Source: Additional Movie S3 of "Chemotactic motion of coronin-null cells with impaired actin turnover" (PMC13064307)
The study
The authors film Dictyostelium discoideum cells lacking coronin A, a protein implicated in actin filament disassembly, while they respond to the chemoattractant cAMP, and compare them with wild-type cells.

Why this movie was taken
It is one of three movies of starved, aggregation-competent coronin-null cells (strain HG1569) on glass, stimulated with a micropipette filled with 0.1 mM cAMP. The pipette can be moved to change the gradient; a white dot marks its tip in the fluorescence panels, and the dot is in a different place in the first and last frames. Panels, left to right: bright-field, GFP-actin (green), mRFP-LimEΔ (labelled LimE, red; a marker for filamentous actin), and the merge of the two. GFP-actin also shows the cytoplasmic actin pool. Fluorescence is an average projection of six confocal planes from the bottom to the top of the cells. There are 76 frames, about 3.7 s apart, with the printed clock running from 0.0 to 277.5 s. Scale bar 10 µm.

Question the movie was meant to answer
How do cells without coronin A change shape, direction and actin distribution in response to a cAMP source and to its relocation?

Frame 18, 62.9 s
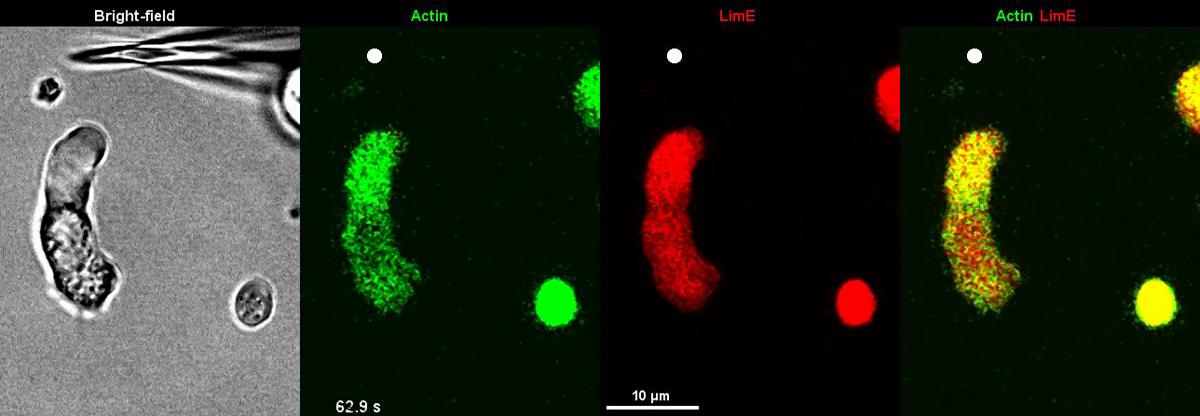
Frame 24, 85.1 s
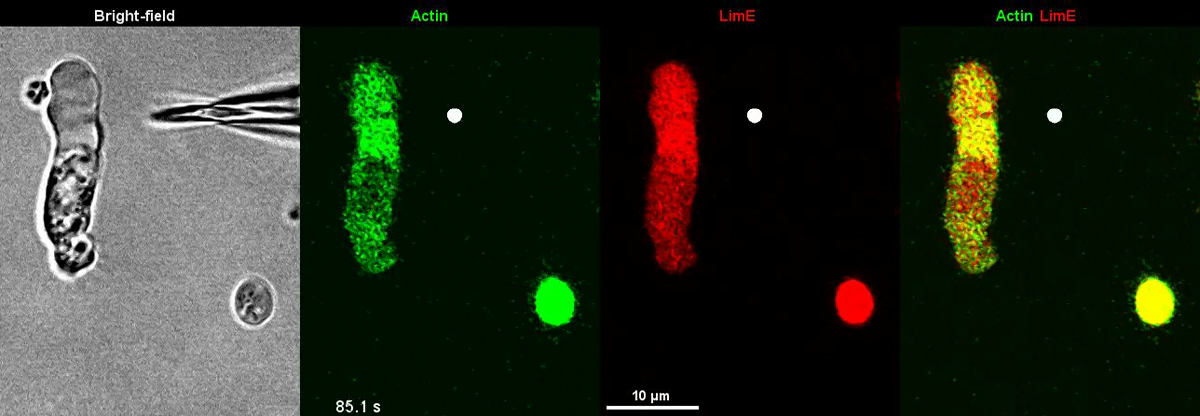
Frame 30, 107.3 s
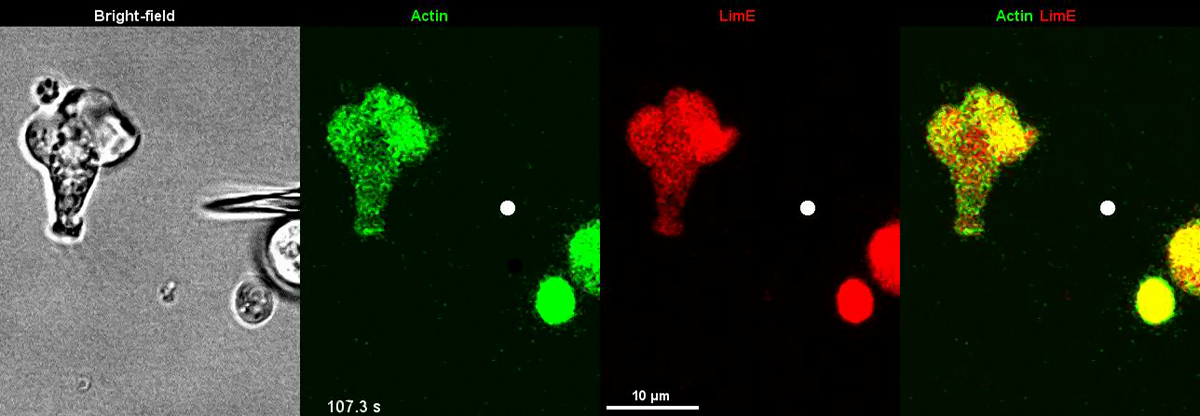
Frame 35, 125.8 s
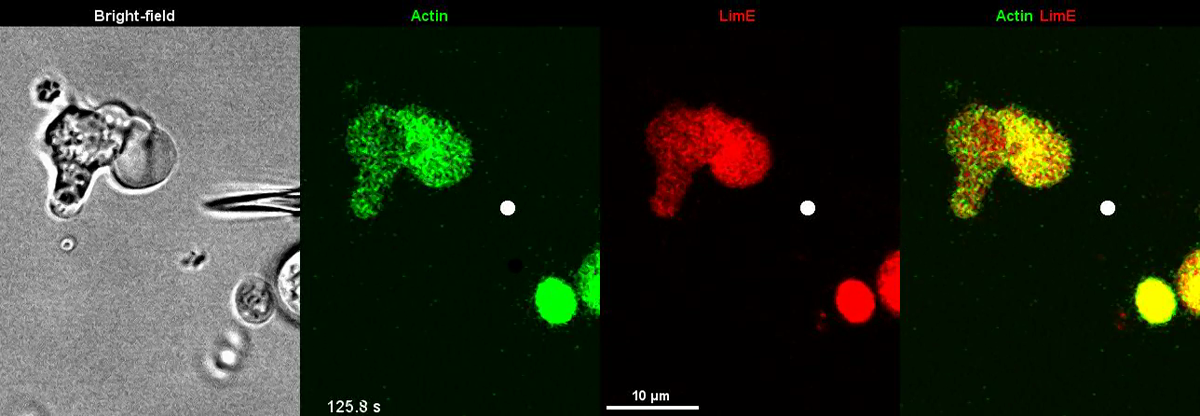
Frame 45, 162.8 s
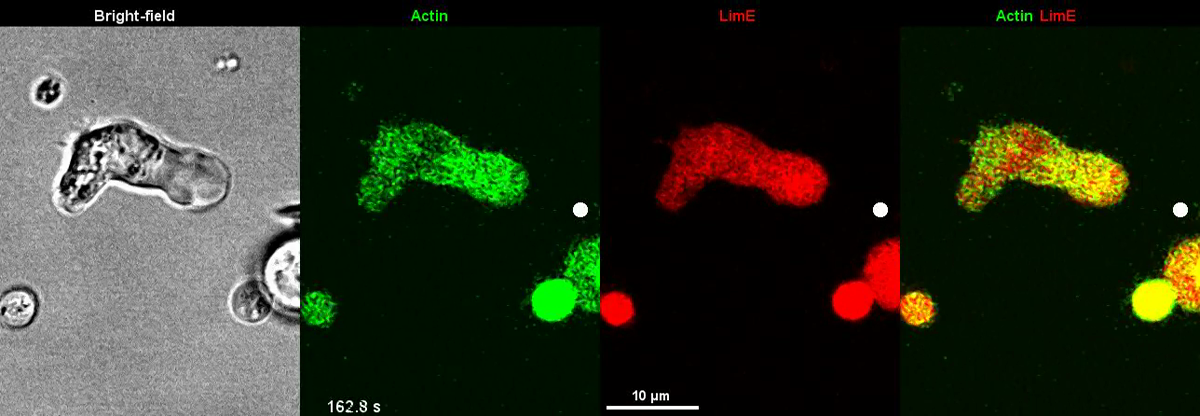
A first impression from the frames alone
Lobes bud from both sides of the neck, and the losing lobe had the head start. Seen: at 92.5 s the neck is narrow. By 99.9 s smooth lobes flank it at nearly the same level on both sides, while the old front has shrunk to a knob between them. The lobe facing away from the source appears first (96 s, per the notes) and is at least as LimEΔ-rich at 99.9 s, yet it is absorbed while the source-facing lobe wins. A second episode gives two lobes flanking the old head (203–211 s), again with the wrong-side lobe budding first. Inference: lobes may start where the actin plug has just cleared and the cortex is weak, with cAMP deciding which lobe persists. Initiation order then would not predict the winner. The source was still settling in the first episode.

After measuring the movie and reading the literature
First lobe out sometimes loses the turn
When the attractant source was moved, a mutant amoeba once put out a rounded lobe facing away from the source a few seconds before the source-side lobe that became its new front, but in its second turn the source-side edge moved first, and the paper already describes this competition between lobes.

The first reader's general claim does not survive: the wrong-side lobe comes first in one of two episodes, not both, and the proposed trigger, clearing of dense actin, came out against. The tests that would establish cause (a measured gradient, Ras or PIP3, thickness-corrected actin) cannot be run on these files.

The first episode is real. Between 92.5 and 99.9 s two smooth lobes appear opposite each other at the neck behind the hyaline front, which collapses to a knob. The lobe facing away is alone at 96.2 s. It covers 16.7 µm2 against 9.9 at 99.9 s, equal one frame later, 3.1 against 41.6 by 118 s; six of six threshold and channel settings agree. The source was on the other side throughout. The loser is brighter in LimEdelta at 99.9 s (197 against 142), but actin-GFP is equal and the excess is gone one frame later. The lead is under 7.4 s.

The second episode has two lobes in the opposite order. The source-side edge advances at 196.1 s, the away lobe at 203.5 s, again in six of six settings.

Neck LimEdelta falls before the first buds, but most on the flank that budded second; the flanks were equal just before budding, and part of the fall is granular endoplasm moving in. In episode 2 the plug fades after source-side growth begins. Shape fits better: both flanks are most concave within a few pixels of the lobe centres, as known for bleb sites. That does not explain which came first, and nearby debris may have mattered.

Adding two cells in file S4, scored by eye, the source-ward lobe persisted in four of four turns and the first-born lost in two of four. One of those losers sat at the old front. None of five other movies showed paired neck lobes with the away side first.

The ordinary reading stands: several protrusions start and the best-oriented expands. That cAMP selects it is inferred. The paper says this and prints both episodes from this movie in Figure 2C, with line scans through the losing lobes, and draws the first in Figure 6; exchanged movie files hide the link. Selective retraction of the worse-oriented pseudopod was measured earlier in wild type. What is left is birth order in a handful of turns: a reason to score more, not a finding.

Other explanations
1. Buds mark sites where the F-actin plug has just cleared (first reader). About 10%. For: neck-core LimE falls 249 to 207 in frames 21-26. Against: the left flank, which budded first, fell only 177 to 157; the right, second, fell 246 to 163; they were equal just before budding. The dimmer granular body (120) did not bud. Part of the neck drop is granular endoplasm advancing: LimE/actin at row 145 rises 1.05 to 1.98. In episode 2 saturated plug pixels fell only 2216 to 2074 before the away lobe, after source-side growth had begun, then to 787. Thickness and the fixed box confound all of this.

2. Geometry or pressure: lobes start at concave flanks. About 40% as a contributor, compatible with the best explanation. For: the neck is narrowest at row 125 (about 4.3 µm), both flanks are most concave at rows 121-129, and the lobes centre on rows 132 and 125-126. The left lobe grew to 12 µm2, roughly 2.7 µm outward, within one 3.7 s frame, faster than the paper's mean front speed of 22.8 µm/min. Against: the authors' phalloidin (Fig 3) and blebbistatin data; concavity was tested in one episode only and lies on both sides, so it does not explain the order.

3. Residual old source or pipette flow. About 10%. The old source was straight ahead and the sweep was on the right; flow not measured.

4. Debris touching the old front, just above the left lobe. About 10%; cannot be excluded in episode 1, absent in episode 2.

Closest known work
Nearest: PMC13064307 (opened; the source). Same cell, same episodes, same competition rule. Left as new: only birth order and timing.

PMC2729408 (opened): wild-type cells extend two pseudopods about 20% of the time and retract the worse-oriented (retracted at 84±8, maintained at 37±3 degrees). Same selection; no birth order in the passages read; shallow gradient, ordinary pseudopods.

PMC12088397 (opened): model of pseudopods competing for a finite actin pool, the gradient-aligned one suppressing others when the signal is strong. Model, not these cells.

PMC5532237 (opened): blebs favour concave regions and flank pseudopods in chemotaxing cells. Same site; wild type under agarose, true blebs.

PMC13012077, PMC13011933 (search result only): local orientation versus competition of pseudopods.

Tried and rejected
- Away-first as a repeated rule: 1 of 2 episodes.
- LimE loss predicting the first bud: flank boxes rank the other way.
- LimE richness of the loser as lasting: frame 28 only.
- Unsettled source explaining left-first: tip on the right throughout.
- Threshold or channel artefact in birth order: 6 of 6 settings agree in each episode.
- First dot search locked onto a false target; redone in a check. Areas first computed at the wrong scale; corrected. The printed sign of left curvature in a check is inverted; the outline itself shows concavity.
- Not possible here: gradient measurement, thickness correction (z-averaged), myosin or membrane marker in this cell. Turns in files S2, S5 and S6 were not scored.

